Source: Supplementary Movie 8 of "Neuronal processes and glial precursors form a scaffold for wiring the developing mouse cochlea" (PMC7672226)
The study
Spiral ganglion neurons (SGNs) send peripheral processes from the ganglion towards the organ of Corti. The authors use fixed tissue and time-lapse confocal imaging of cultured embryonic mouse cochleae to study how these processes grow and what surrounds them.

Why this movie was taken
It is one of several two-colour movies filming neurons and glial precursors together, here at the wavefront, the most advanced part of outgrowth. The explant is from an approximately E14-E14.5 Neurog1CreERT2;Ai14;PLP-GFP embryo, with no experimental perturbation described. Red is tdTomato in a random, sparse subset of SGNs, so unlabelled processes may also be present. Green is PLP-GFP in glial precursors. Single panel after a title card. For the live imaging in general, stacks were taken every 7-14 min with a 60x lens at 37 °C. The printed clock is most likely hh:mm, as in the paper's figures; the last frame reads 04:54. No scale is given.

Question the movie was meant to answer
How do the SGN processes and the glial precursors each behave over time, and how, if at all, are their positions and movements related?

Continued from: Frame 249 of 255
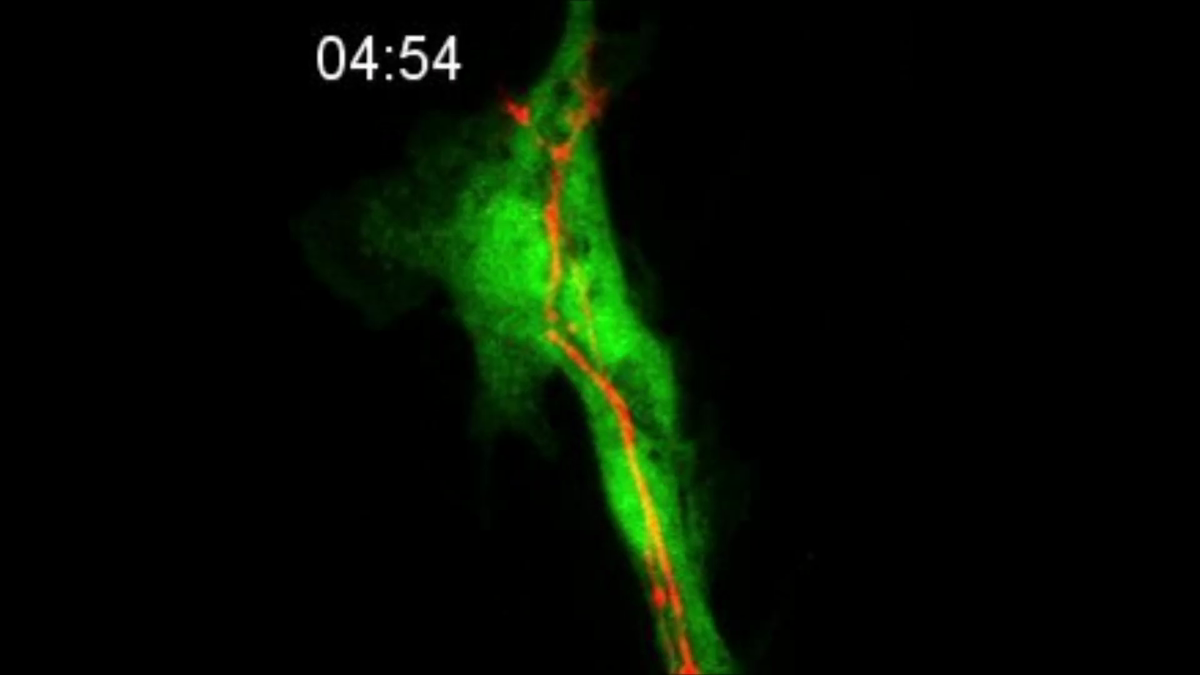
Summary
SGN growth cones extend, pause and retract over a moving surface of glial precursors, which send out broad sheets and leading processes while their cell bodies shift back and forth. At the start, the glia already reach beyond the labelled neurite. By 00:42 they have remodelled their protrusions with little body movement. The first neurite then retracts until about 01:38, more than one glial body length in all, while a second takes a separate path over the same glia. By 02:20 the foremost glial body has moved, mainly sideways, on a stretched bridge, and the first neurite has regrown onto that bridge. It reaches the base of the foremost cell by about 02:48, as that cell slips back, and passes its body by 03:30, while the second neurite withdraws and a glial process surges out of the field ahead. Near 04:12 the glial front thins to a sheet, the foremost body has moved forward again and the growth cone splits. By 04:54 the second glial body has advanced by most of its length and a thick glial process again runs out of the field. Over the movie the neurite gains far more ground than the foremost glial body. Adhesion, actin-driven protrusion and actomyosin tension probably underlie these changes, but none is labelled.

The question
Partly. Some glial protrusion extends ahead of the visible neurites throughout (frames 91-249), though only as a thin sheet around frames 226-234. Both populations are dynamic, but neurites advance and retract mainly within glial territory. The first neurite's regrowth along the existing bridge (frames 166-204) supports glia as a substrate or guide. Glia also keep protruding while that neurite retracts (frames 114-144), so they do not need its tip. The order is not strict: the growth cone overtakes a glial body (frame 204), a spike leaves the visible glia (frame 181), and one arm briefly passes the sheet's edge (frame 234). In two sibling wavefront movies (Movies 7 and 9) a labelled tip also extends beyond the glia beside it, for over two hours in Movie 7. Elsewhere, mice whose cochleae lack Schwann cells still send SGN processes to the organ of Corti, but many bypass it and radial fibres are disorganised (PMC3981815), which fits glia as organisers rather than an absolute requirement. Unlabelled neurites, projection, few cells and no perturbation leave causation open here.

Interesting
1. Two neurites on the same glia move in opposite directions twice: the first retracts while the second grows (frames 129-144), and later the first advances while the second withdraws (frames 181-204). Tip-intrinsic state or local contact may decide behaviour. The opposite motions are fairly certain, the cause is not. Imaging microtubules and growth cone actin while labelling all neurites would test this.

2. The single straight strand opens into a kinked strand and a thinner, straighter one as two glial bodies move forward beside it (frames 226-249). Glia may pull adhering neurites apart. The separation is clear, but traction is only moderately likely, since the kinked strand may be the second neurite on its own route, or slack. Labelling the neurites in different colours, laser-cutting the glial attachment and measuring recoil, or blocking glial myosin, would test it.

3. The growth cone splits, and the arm on the brighter glial process broadens while the other, which had passed the sheet's edge, shrinks (frames 226-249). Thicker or more stable glial contact may select the surviving arm. Confidence is low from one event, and the movie ends before one arm clearly wins. Ablating the glial process under one arm, with 3D imaging of contact, would test it.

